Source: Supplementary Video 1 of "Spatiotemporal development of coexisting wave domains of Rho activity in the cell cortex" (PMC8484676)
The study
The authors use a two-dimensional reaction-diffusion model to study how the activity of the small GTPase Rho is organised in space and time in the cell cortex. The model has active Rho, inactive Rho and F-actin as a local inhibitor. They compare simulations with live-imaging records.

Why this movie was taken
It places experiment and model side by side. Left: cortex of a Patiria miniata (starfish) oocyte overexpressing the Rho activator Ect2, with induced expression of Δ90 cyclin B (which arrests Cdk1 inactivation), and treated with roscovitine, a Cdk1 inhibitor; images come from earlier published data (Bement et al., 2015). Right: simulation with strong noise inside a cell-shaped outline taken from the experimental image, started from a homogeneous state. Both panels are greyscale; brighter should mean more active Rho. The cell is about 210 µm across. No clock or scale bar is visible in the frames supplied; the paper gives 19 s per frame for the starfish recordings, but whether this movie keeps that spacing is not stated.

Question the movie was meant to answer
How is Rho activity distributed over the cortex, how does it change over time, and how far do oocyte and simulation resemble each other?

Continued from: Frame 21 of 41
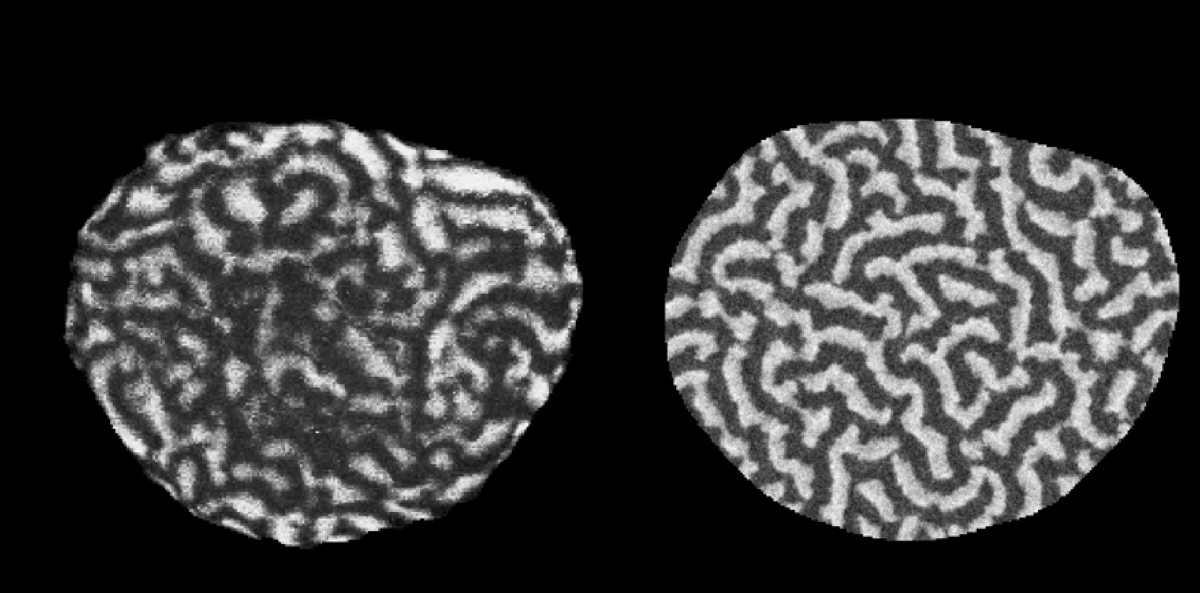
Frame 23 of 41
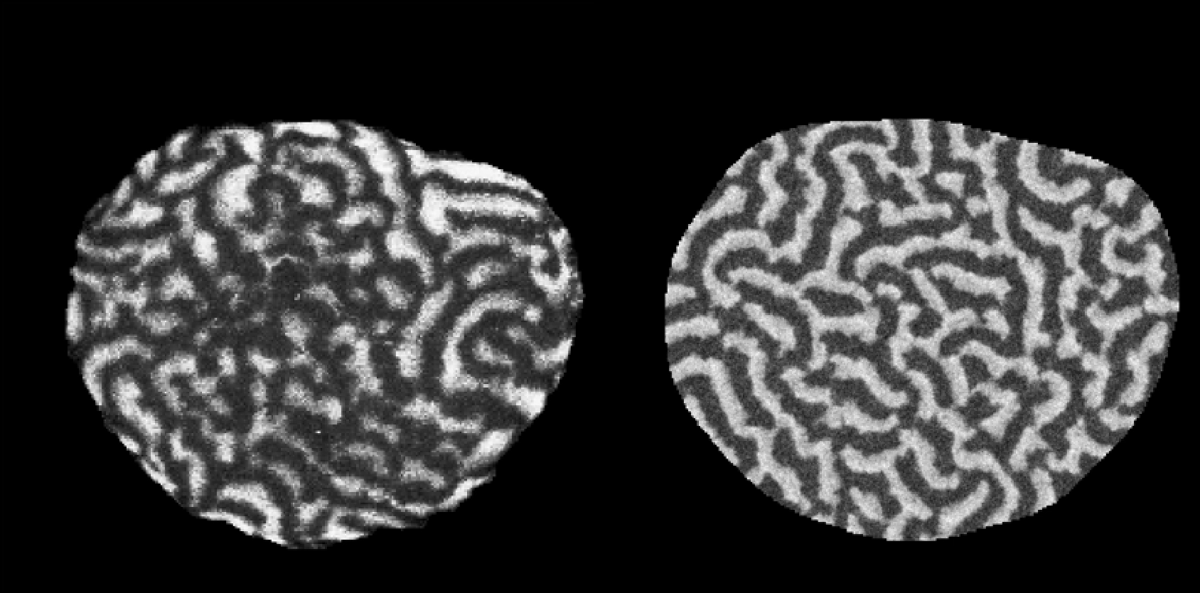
Rho activation on the oocyte's right flank reorganises into nested turns again, so this source has recovered a spiral-like shape after another ragged spell. The scattered spots beneath the arch first gather into a loose ring, then join as a hook around a small quiet core, while the arch lengthens into a smooth C outside it. Probably the core's patchy F-actin inhibition has evened out enough for one front to curl through it; activity beside the core has gone round about one and a half times since frame 13, at about one turn per seven frames.

At the top, the right-hand patch briefly extends into a hook, then shortens as a small arch appears in the gap between the pair. That gap was therefore only temporarily refractory. Low in the central cortex, the short band gives way to many separate patches: the region is excitable, but its fronts stay short.

In the simulation, the arc that surrounded the upper right spot widens into a U and moves away from the rim, leaving its centre nearly quiet. Elsewhere bands again occupy the places they held six frames before, so the central curl's loss of its lower connection is part of that advance and not evidence of noise destroying it.

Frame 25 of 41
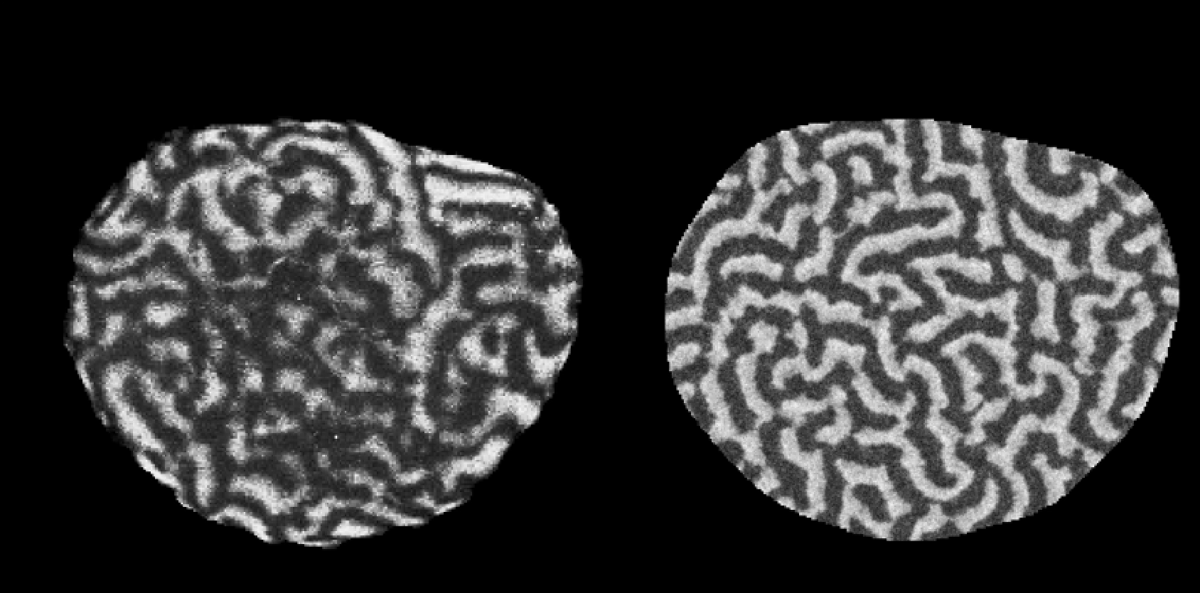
Rho activation on the oocyte's right flank curls tighter as its outer front is shed. The inner hook's free end extends up the rimward side until it nearly closes a ring, about 20 µm across, around a small quiet core. This fits a spiral tip advancing into recovering cortex: closure at frame 19 was followed by breakup, but activity beside the core has now gone round nearly twice since frame 13. The smooth C outside thins and breaks: its upper arm moves outward as a separate band while its lower limb dims. A neighbouring band then joins the long central one, probably because F-actin inhibition has lifted between them. The stacked bands still creep rimward.

At the top, the paired patches become linked around a quiet core while arches outside lengthen, about seven frames after the last firing, so the rhythm holds although this source again looks more like curling wave ends than a single pulsing spot.

In the simulation, a new spot lights up at the upper right source at frame 24, six frames after the last, while the U it shed before has moved farther from the rim. Successive fronts therefore leave a fixed modelled source once per cycle, much as from the oocyte's top.

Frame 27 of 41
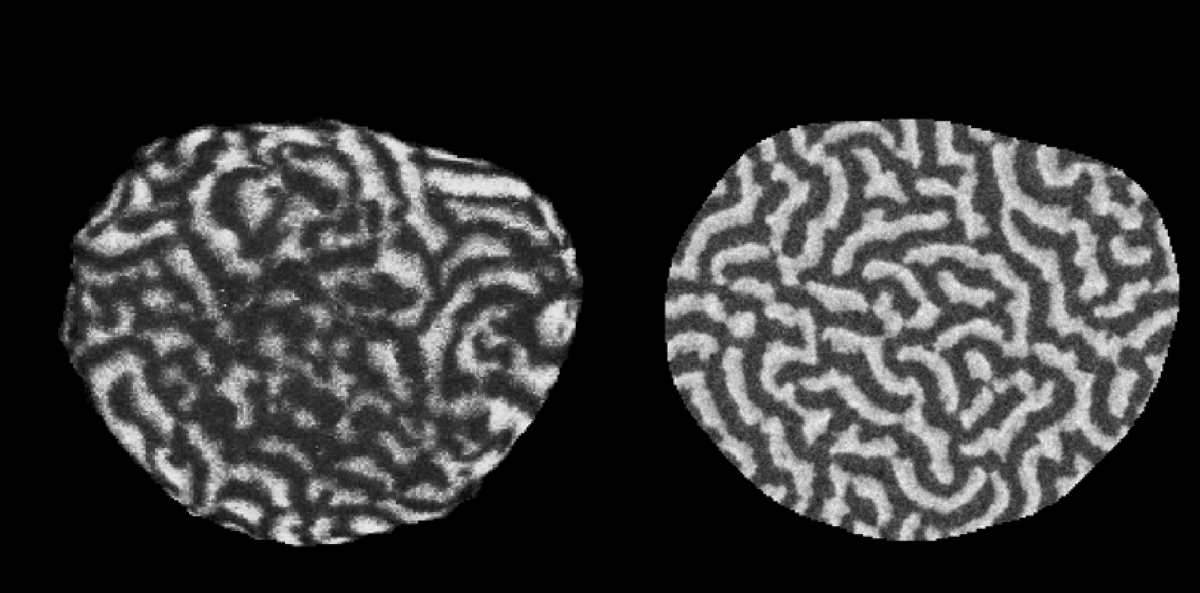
Rho activity on the oocyte's right flank sheds another front instead of sealing its near-closed ring. The ring opens within one frame into a C; its outer arm then advances toward the centre and merges with the long central band into a smooth arch, while a shorter hook forms inside and another arch lies beyond. Probably activation re-enters cortex near the core as F-actin inhibition declines. The nested order supports a rotating source, and activity beside the core has now made about two turns since frame 13.

At the top, the paired patches separate. The left one becomes a wedge inside a lengthening arc, the right one a separate band, and a diagonal front strengthens on the side toward the left flank. The linked curl of last time was therefore short-lived, and a focus firing outward fits again.

In the simulation, frame 27 repeats the arrangement of frame 21 with longer, smoother bands. The U at upper right travels on from its source, and the central arch encloses a patch as neighbouring fronts follow one another, so these focal shapes belong to wave trains and do not need chance reconnection to explain them.

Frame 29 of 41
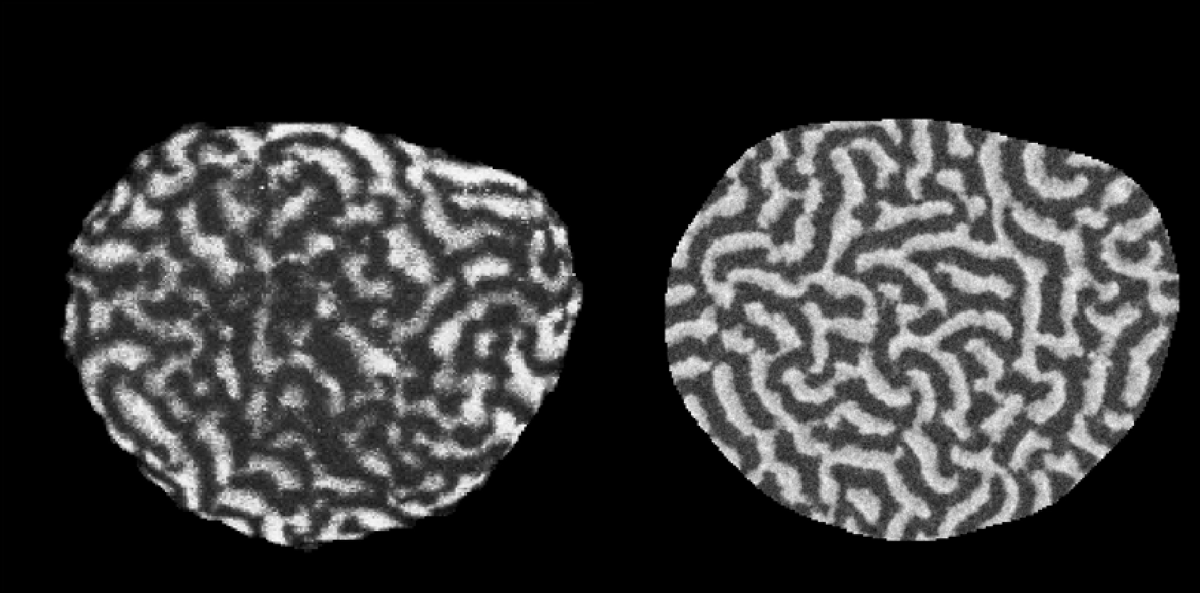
Large-scale order in Rho activity breaks down on the oocyte's right flank, while activation itself continues. The smooth nested arches fragment within one frame: the inner C gives way to separate patches, then a shorter hook appears nearer the rim with patches on its central side. Each piece probably meets cortex at a different stage of recovery from F-actin inhibition, so neighbouring fronts lose step. This source sheds ordered fronts only in spells, although activity beside its core still circulates at the same pace.

At the top, the wedge and band become paired patches beneath an arch. The arch then lengthens and advances toward the upper rim while the left arc breaks up, so outward spread is now one-sided. Some central patches lengthen into short bands, showing that this region can carry fronts without linking them widely.

In the simulation, the central arch joins a neighbouring band on its left and then the long band on its right, yet the overall pattern still matches that of six frames earlier. The modelled fronts stay in step and are becoming longer, while the oocyte's right flank becomes more fragmented.

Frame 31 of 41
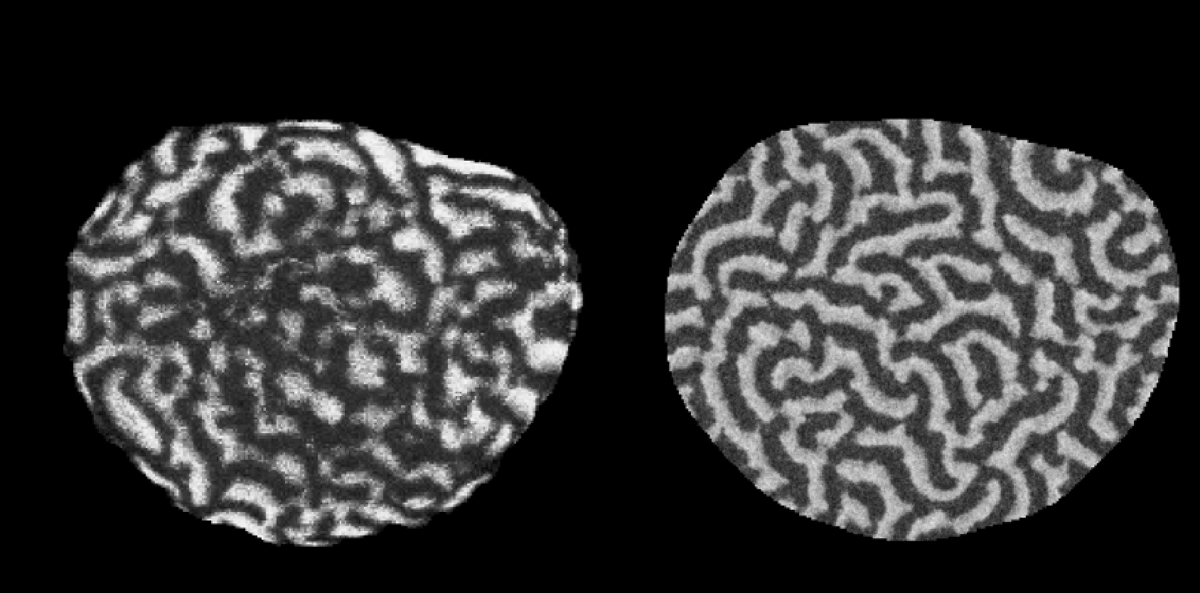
Rho activity at the oocyte's top source is regaining focal order while the right flank fails to hold it. At the top, the left arc strengthens and curves, and patches to its right join into a hook, making a nearly closed ring about 45 µm across around a small patch, with the older arch outside. A pattern of that size has now returned repeatedly, at intervals of about seven frames, supporting a persistent source, although the hook does not separate pulsing from rotation.

The right-flank pieces join into a long C around a spot, then break into patches within one frame. Probably activation briefly links cortex at similar stages of recovery, before uneven F-actin inhibition cuts the front again. The stacked bands nearby still creep rimward at about 2 µm per frame, so incoherence there is local.

In the simulation, a hook lies within nested arcs on the left, and at upper right the source fires again at frame 30, six frames after the last, so that a growing inner spot sits within a U that is moving away from the rim. Nested order and outward travel are therefore both present in the model.

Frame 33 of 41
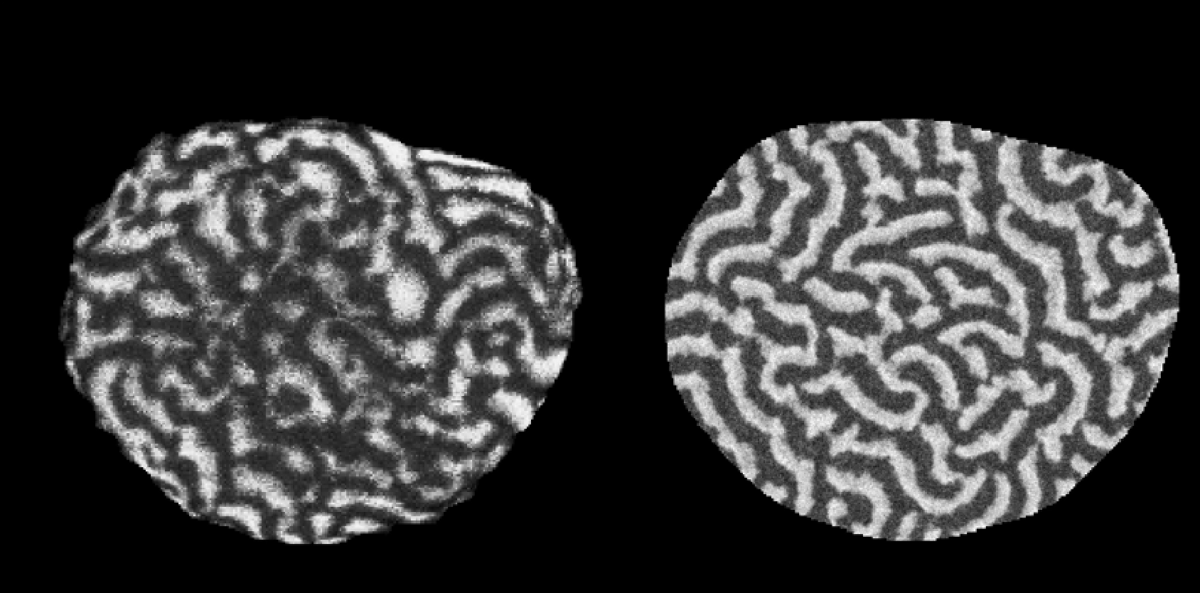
Rho activity on the oocyte's right flank regains large-scale order, so its fragmentation was again temporary. The patches first lengthen into separate curved pieces, then within one frame become two nested arches around a broken ring of small patches. Activation probably spreads through cortex that has recovered from F-actin inhibition at similar times, joining neighbouring pieces into fronts. The broken core shows no clear tip, although activity beside it keeps circulating.

At the top, the ring opens into patches and its hook shrinks, while the arch outside persists near the rim. Low in the central cortex, a short diagonal band gives way to a ring about 25 µm across, like the earlier one there; even this weak region can briefly support focal order. Nearer the right flank, a patch lights up and broadens: its outer edge advances by 2–3 µm in the last frame while its rear has yet to switch off, so it is a thick front setting out.

In the simulation, two central limbs join into a long arch enclosing a detached fragment, and the U at upper right moves on from its source. The bands are smoother than at the same stage of earlier cycles, and still match them in place.

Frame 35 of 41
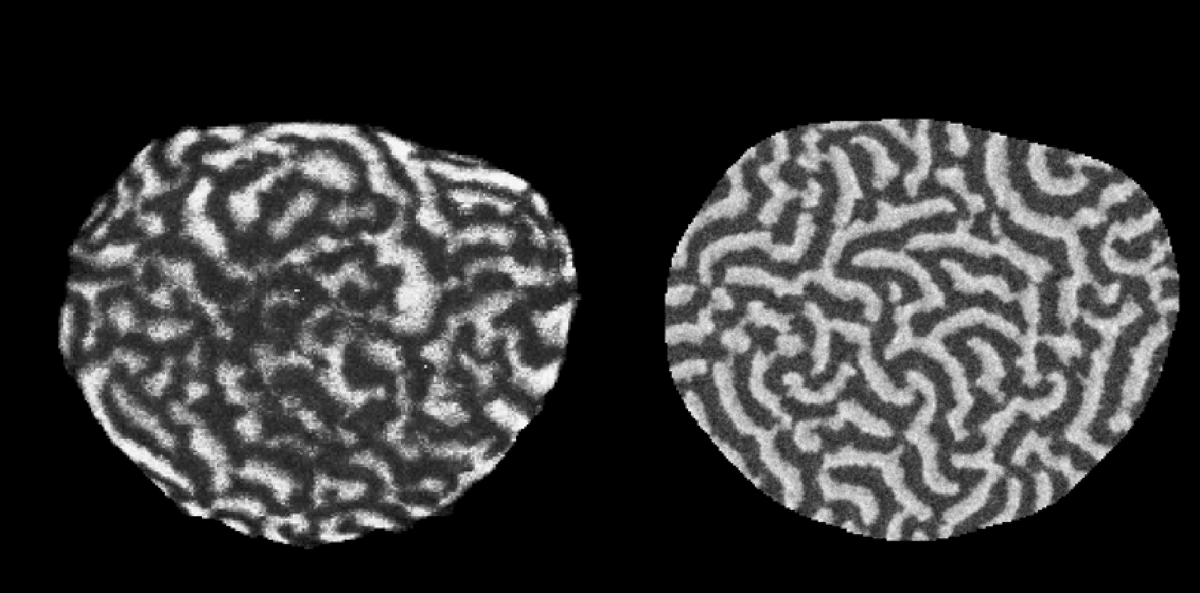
Rho activity on the oocyte's right flank travels outward again but loses its nested shape as it goes. The two arches move toward the upper rim at a little over 2 µm per frame, the usual pace, first thinning and linking at their ends, then shortening into separate, straighter bands, while the core behind them joins into an irregular branched band. Probably uneven F-actin inhibition lets the crests pass but extinguishes their limbs. No turning tip is visible.

The broad patch nearby fuses with activity above it into a bent band. Its outer edge keeps advancing, by about 3 µm per frame along its path, while its rear has only begun to move, so cortex there stays active for about five frames where three is typical; local inactivation may be slow. The small central ring dissolves, while a C about 25–30 µm across forms beside it, toward the right flank. At the top, a short diagonal band lights up beneath rebuilt patches and a lengthened left arc, restoring focal order.

In the simulation, a left hook forms and becomes a U within one frame, and the central arch advances into the position it held six frames before. The U at upper right moves outward and smooths, so modelled curls last and emit waves.

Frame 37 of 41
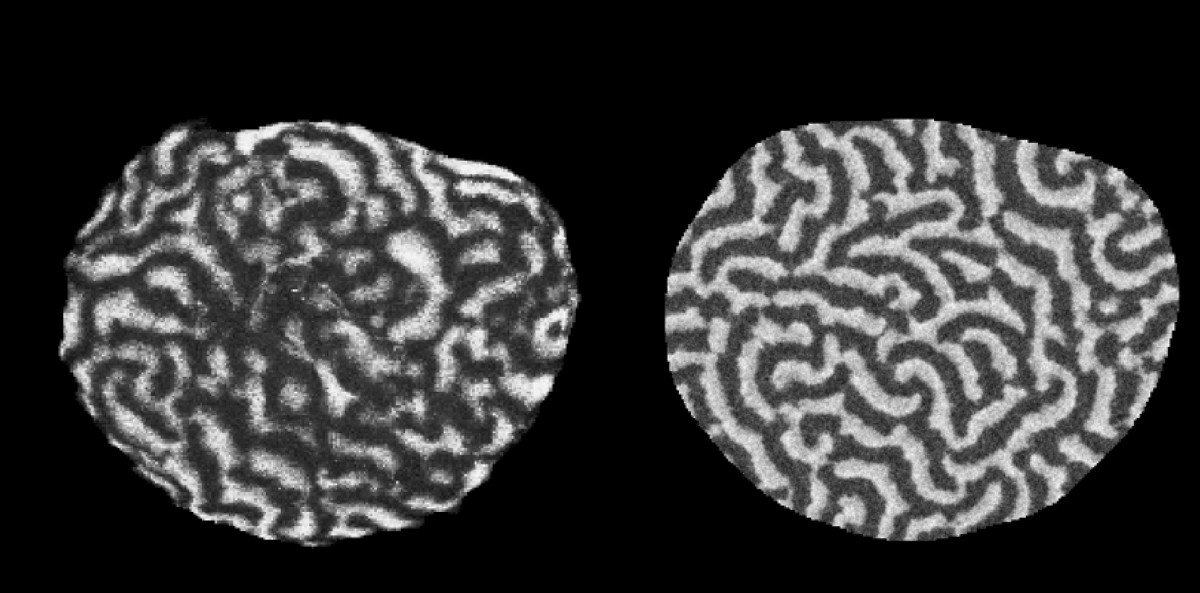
Active Rho in the broad patch near the right flank switches off from the rear while its front travels on. A notch appears on its central side, then the patch hollows into a smooth C whose outer edge keeps advancing by roughly 2–3 µm per frame. It is therefore a thick travelling front and not a fixed active domain; probably F-actin inhibition built up late at its rear, and the site where it began is now quiet. The branched band behind breaks into a short patch, a diagonal band and a small arch, so the right flank stays fragmented.

Order shifts to the left flank, where dim patches join into longer bands, an arc encloses a brighter patch and a hook forms below. At the top, the left arc disappears as a separate band and the inner patches break into dim spots, while the arch outside brightens. The central C splits into two bands.

In the simulation, fragments on the left join into long bands nested around a hook. At upper right the source fires again at frame 36, still six frames after the last, and the earlier U moves farther out.

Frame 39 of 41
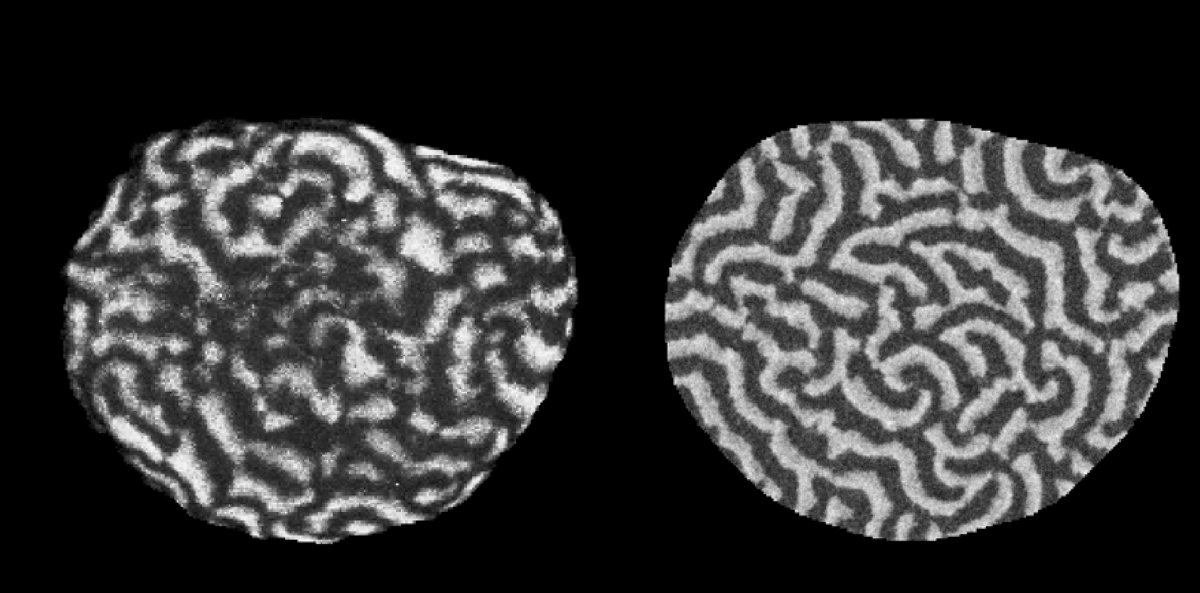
The C of active Rho near the oocyte's right flank keeps travelling and breaks unevenly. Its middle thins, then the C breaks: the lower limb moves outward as a short band, while the broad upper end, still bright, also moves on. Its outer edge has advanced about 20 µm from where it stood at frame 32, and the cortex where the patch began has been quiet since frame 37. Probably F-actin inhibition builds up faster along the thinner limb than behind the thick upper end. Inside the former C, a short band advances into the newly quiet cortex, as expected of a following front.

At the top, the left arc returns around a brightening central spot, and a diagonal band on the right rebuilds an open ring about 45 µm across, again about seven frames after the last and supporting a recurring source. The central cortex curls one band into a small hook, while the left flank's upper bands break into dim patches.

In the simulation, a central band curls at one end into a smooth hook. The upper right source is midway between firings, with its newest arc spreading, so the model sustains curls that keep emitting fronts.

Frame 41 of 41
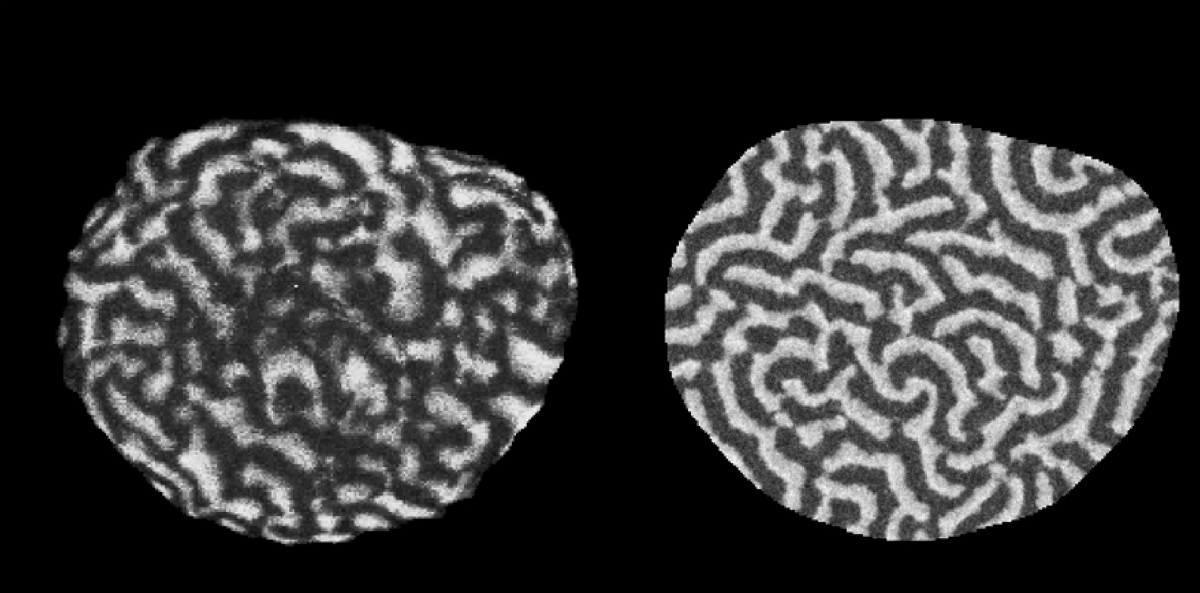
The thick front near the oocyte's right flank leaves the cortex it had occupied and narrows into a diagonal band farther toward the rim, as F-actin inhibition presumably catches up behind it. The following band broadens and lengthens into the quiet cortex, and the site where the patch began lights up again about eight frames after it first did, so that cortex has completed a cycle. Farther toward the rim, patches fuse into a long S-shaped front within one frame, then its middle breaks and its upper part links to an arc, again as if recovery were uneven.

At the top, the ring breaks up and its central spot goes quiet, while the outer arch reaches the rim with a shorter arch behind it, supporting outward firing. Low in the central cortex, a patch opens into an arch about 25 µm across around a quiet core, near where the small ring formed eight frames earlier, so weak cortex keeps the rhythm too.

In the simulation, the upper right source and the central curl persist and keep sending out fronts. The model therefore reproduces repeated cycling, travelling wave trains, recurrent sources and lasting curls, but not the oocyte's regional contrast or its ragged fronts.

